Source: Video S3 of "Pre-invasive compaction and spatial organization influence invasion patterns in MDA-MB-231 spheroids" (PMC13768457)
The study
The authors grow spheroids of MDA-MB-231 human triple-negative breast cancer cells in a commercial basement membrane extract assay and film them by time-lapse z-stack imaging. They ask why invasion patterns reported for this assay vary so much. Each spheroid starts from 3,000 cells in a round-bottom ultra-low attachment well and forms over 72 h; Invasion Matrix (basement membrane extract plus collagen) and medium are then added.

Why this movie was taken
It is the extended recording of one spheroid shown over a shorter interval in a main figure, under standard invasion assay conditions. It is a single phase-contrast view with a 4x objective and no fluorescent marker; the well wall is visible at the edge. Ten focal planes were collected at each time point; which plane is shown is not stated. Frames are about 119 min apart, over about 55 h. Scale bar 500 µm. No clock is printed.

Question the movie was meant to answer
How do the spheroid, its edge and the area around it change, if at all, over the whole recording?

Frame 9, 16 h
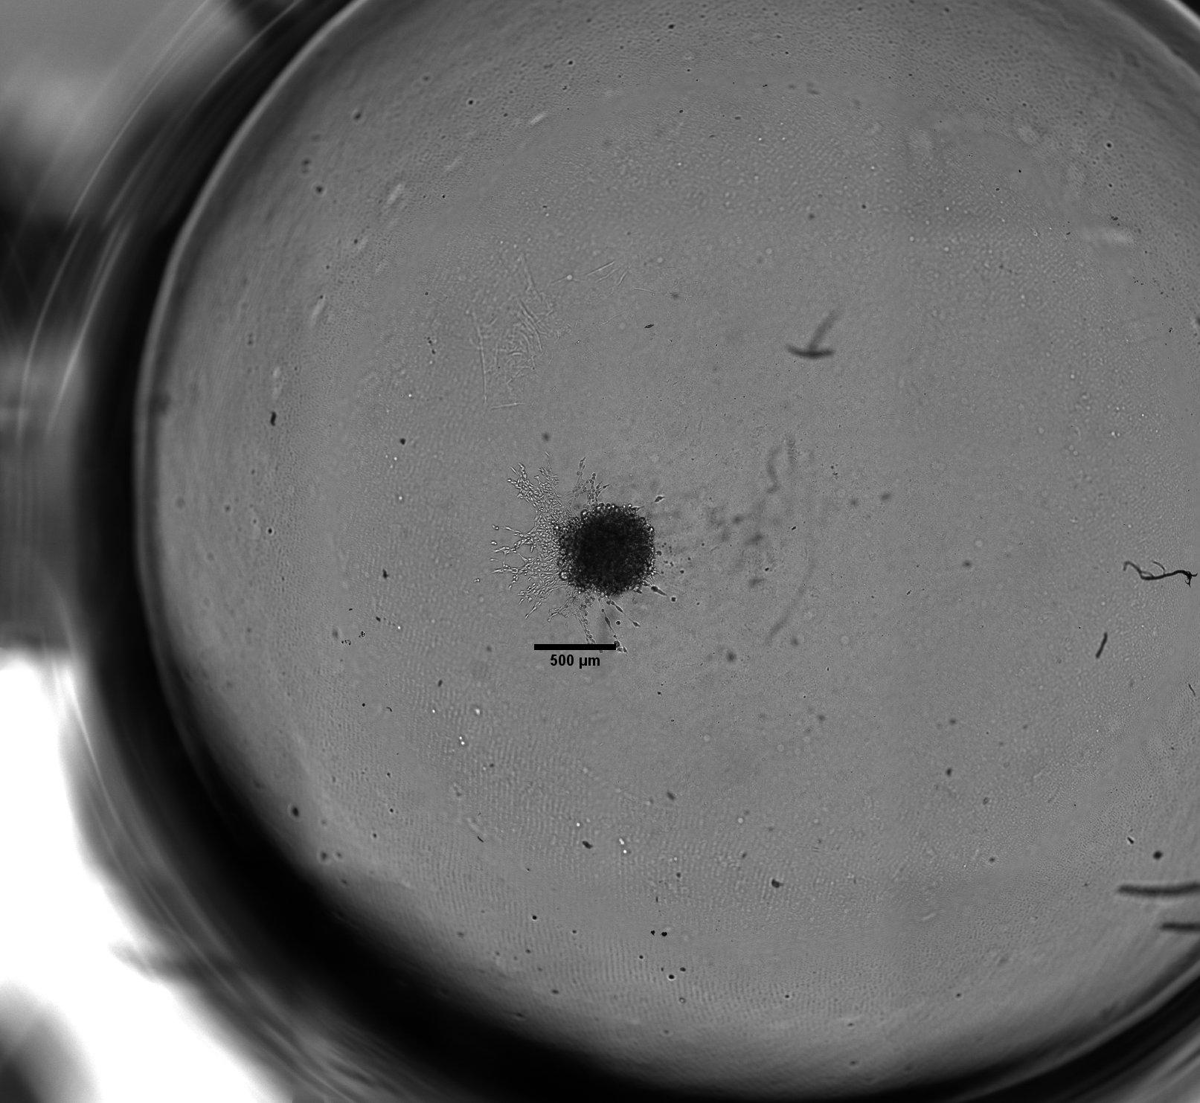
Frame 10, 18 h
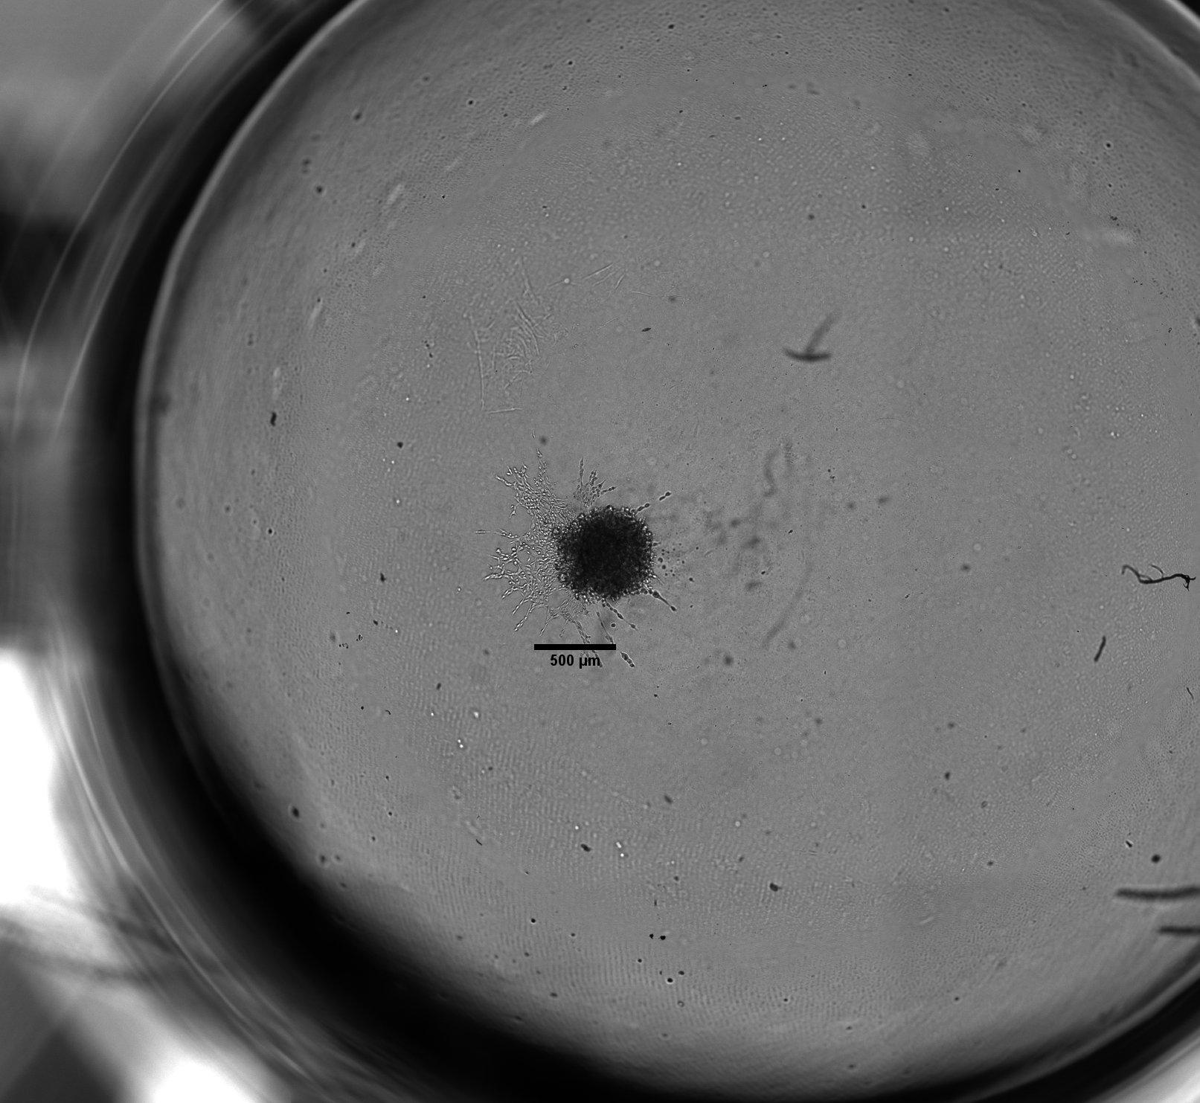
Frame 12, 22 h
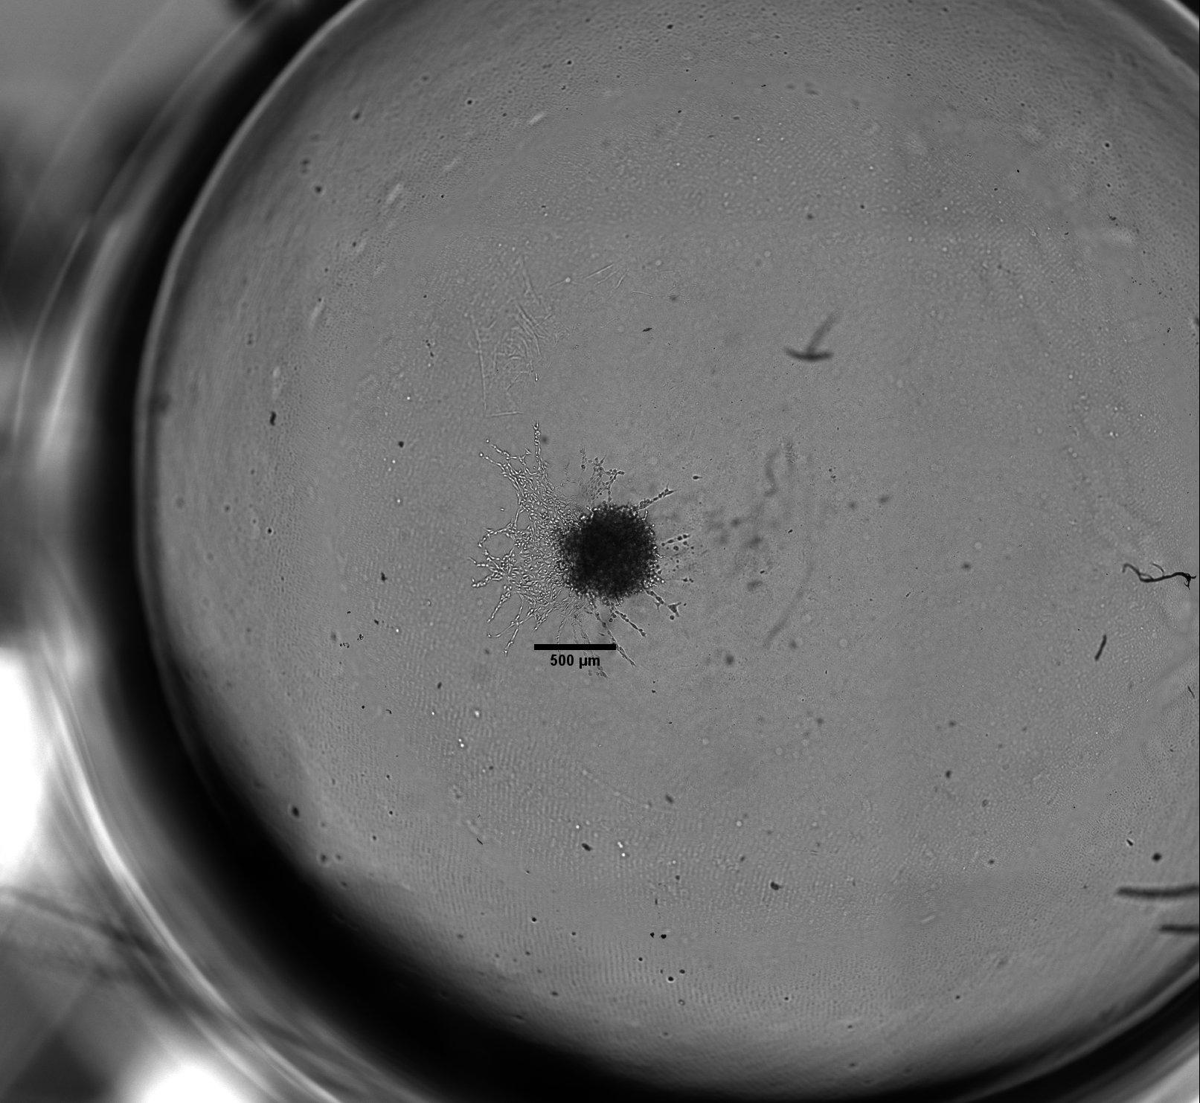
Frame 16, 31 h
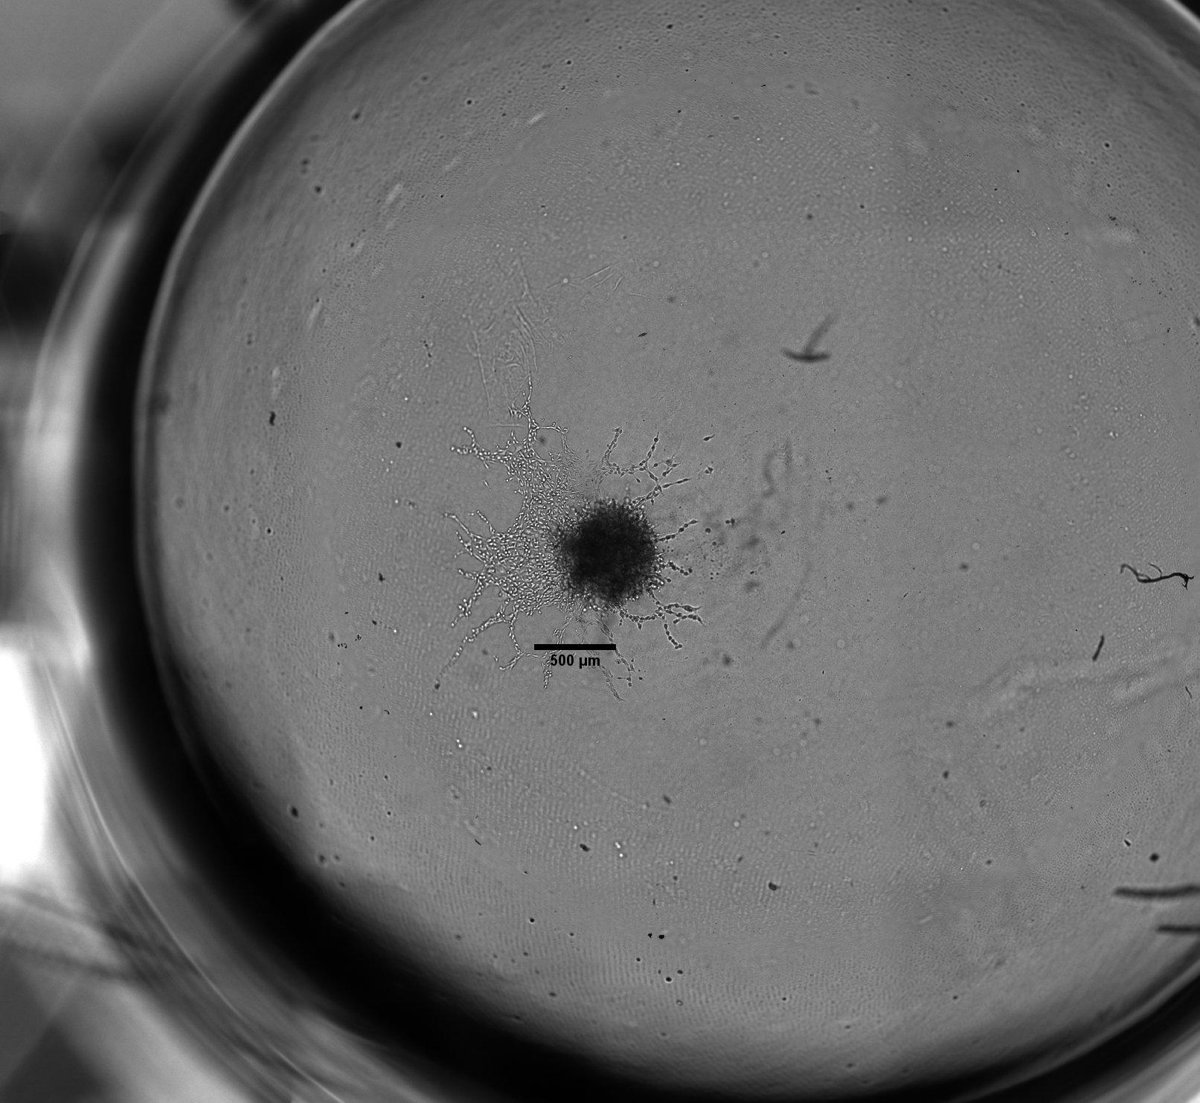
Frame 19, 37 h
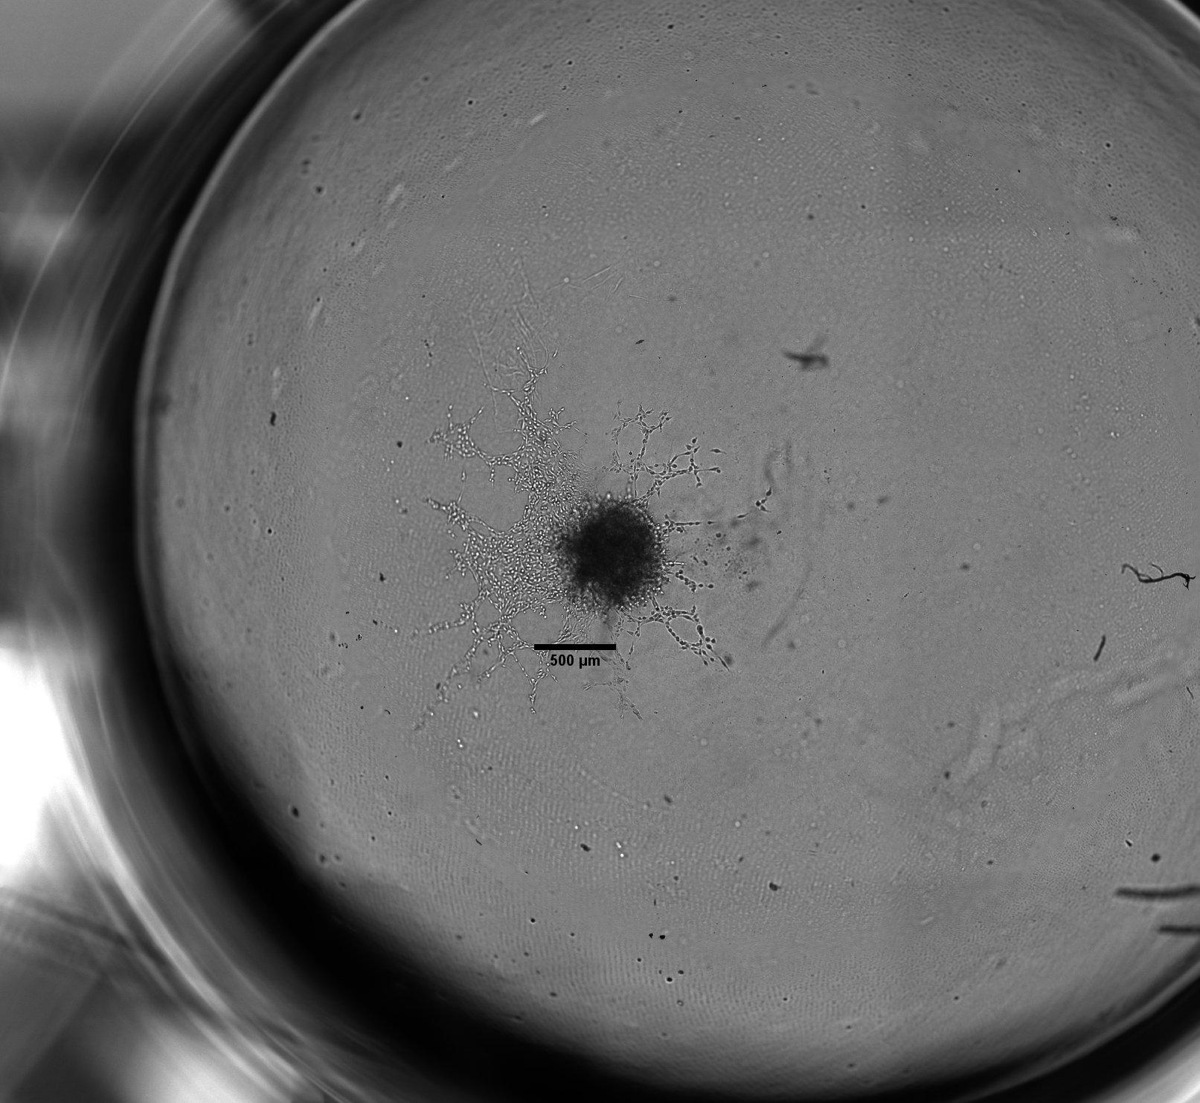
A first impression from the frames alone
Fold-like bands appear far outside the pulled zone, then turn up in successive sectors of the well. Seen: faint bands appear near the wall at 16 h, run down the same side by about 20-29 h, reach the next sector by 31-33 h, and form a V-shaped pair of bands by about 47-55 h. At 16 h, gel bodies about 1 mm from the spheroid had not yet clearly moved (they did by 22 h), so spheroid traction decaying smoothly with distance does not easily explain a fold 3 mm away. Inference: the gel edge may be peeling from the wall or floor, with a detachment front travelling round the well, helped by cell tension, gel shrinkage or swelling, or evaporation. If so, the matrix boundary changes during the assay and differs between sectors. That could be an unrecognised source of the variable invasion patterns the study asks about. The notes treat the bands mainly as a result of cell pulling.

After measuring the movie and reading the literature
Loose drifting strand, not a peeling gel edge
In one well, faint bands near the wall are real, but they jump back and forth by more than a millimetre between frames before settling, which fits a soft loose strand better than a front of gel peeling off the wall; what the strand is made of, and whether the gel itself moved, could not be tested.

What could not be tested comes first. There is no z-stack of this well, no cell-free or contraction-blocked well and no bead-filled gel. The material, its depth and the movement of the gel beside it are therefore unknown.

The first reader saw faint bands far from an MDA-MB-231 spheroid and proposed gel peeling from the wall, with a front travelling round the well. The bands are real. Structure appears in the upper right at 16 h (contrast 0.24 to 1.58), about 3.3 mm from the spheroid, and later in the lower right. Profiles across bands are 4.6-20.9 high, against 0.3-1.0 in 5 of 5 no-band controls.

The travel is not orderly. At 20 h the object is already in the lower right; at 22-28 h it lies along the upper right side; at 31 h it is back in the lower right. The covered fraction of the lower right goes 0.096, then 0.03-0.05, then 0.24. This is one reversal in one well; Video 2 repeats it but is the same well. If one object, it moved over 1.5 mm in two hours, far above the authors' mean matrix speeds of 2.9 and 47.1 µm/h. It then settles, and the pattern is stable from about f23.

In 3 of 3 frames measured, the far part is wider and fainter than the part near the wall, consistent with an object leaving the focal plane, though one middle segment did not widen. None of 4 other wells showed moving bands, with lower sensitivity in three of them; two contain large anchored strands.

Several results count against a freely moving strand. Cutting at stitching seams, which I first took as evidence of motion during the mosaic, stands out in only 1 of 10 band frames. The upper-right piece stays in place from 16 h to the end. Specks 2.4-3.1 mm out stayed within one pixel, but may lie on plastic, so they say little about the gel.

The reader's timing argument also fails: 3 of 3 landmarks about 1 mm away had moved one pixel by 22 h, as did more distant ones.

The best reading is a loose transparent strand held near the right wall, about 65%. A locally torn strip of gel remains possible (15%), a travelling front less so (10%).

The paper's text, legends and supplement text do not mention the bands. Fig 2 could not be opened. The nearest paper opened, ArtSeg, describes foreign objects as a common artefact. Nothing links the bands to invasion.

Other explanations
1. Gel peeling with a front travelling round the well (first reader): about 10%. For: starts near the wall, long-lived segments, later closer in, settles into a stable shape. Against: one clear reversal, absent in 4 of 4 other wells. Speck stillness counts only weakly against it.

2. A locally torn strip of gel or its surface skin, flapping: about 15%, separated from the favoured reading only by its material, which is untested. A local defect, not a front.

3. Folds from spheroid traction: about 3%. Against: 3.3 mm away, sudden, reversing, landmarks at 0.8-1.2 mm moved only 1 px by f12.

4. Lid condensation, meniscus or plate underside: about 6%. Sharp proximal edges argue against a surface far away; the fixed upper-right piece could still be such a mark. Not excluded without z data.

5. Stitching or focus artefact alone: about 1%. Coherent bands cross tile interiors; seam steps are mostly unremarkable.

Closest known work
Nearest opened: PMC9259686 (ArtSeg; passages). Same: foreign objects introduced during sample preparation, such as dust and dead-cell fragments, are a common artefact in brightfield cell microscopy. Differs: single-image segmentation, not a moving strand in a spheroid assay. What is left as new is only a local description of one contaminated or damaged well; no biological novelty.
PMC11069407 (opened, passages): collagen contracts toward glioblastoma spheroids in the far field before migration. Same: matrix movement away from cells. Differs: no wall bands in the passages read.
Not opened, search openings only: PMC13639091, PMC4909212, PMC10585335, PMC7854660, on cell-driven matrix deformation.
Searches for gel detachment from a well wall returned no travelling front in the openings.

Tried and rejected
Seam cuts as proof of motion during the mosaic: rejected, only 1 of 10 band frames stands out. Band position across the y=440 seam: inconclusive. Conserved strand length: dropped, because T-shaped overlaps make the centre line ambiguous. One mid-strand width (f17, 226 µm) is intermediate, while f28 mid (159 µm) is no wider than proximal (171 µm), so widening is not a smooth gradient. Low frame-to-frame correlations (0.18-0.50 up to f17-18) are partly camera-position noise. The left-flank comparison area was contaminated by invading cells. Whole-frame offsets at f3-4 (about 23 px) cause false texture differences in the top tiles. One landmark at 1.16 mm gave a 10 px shift by f24 but with weak match (0.58-0.63), and was not used.

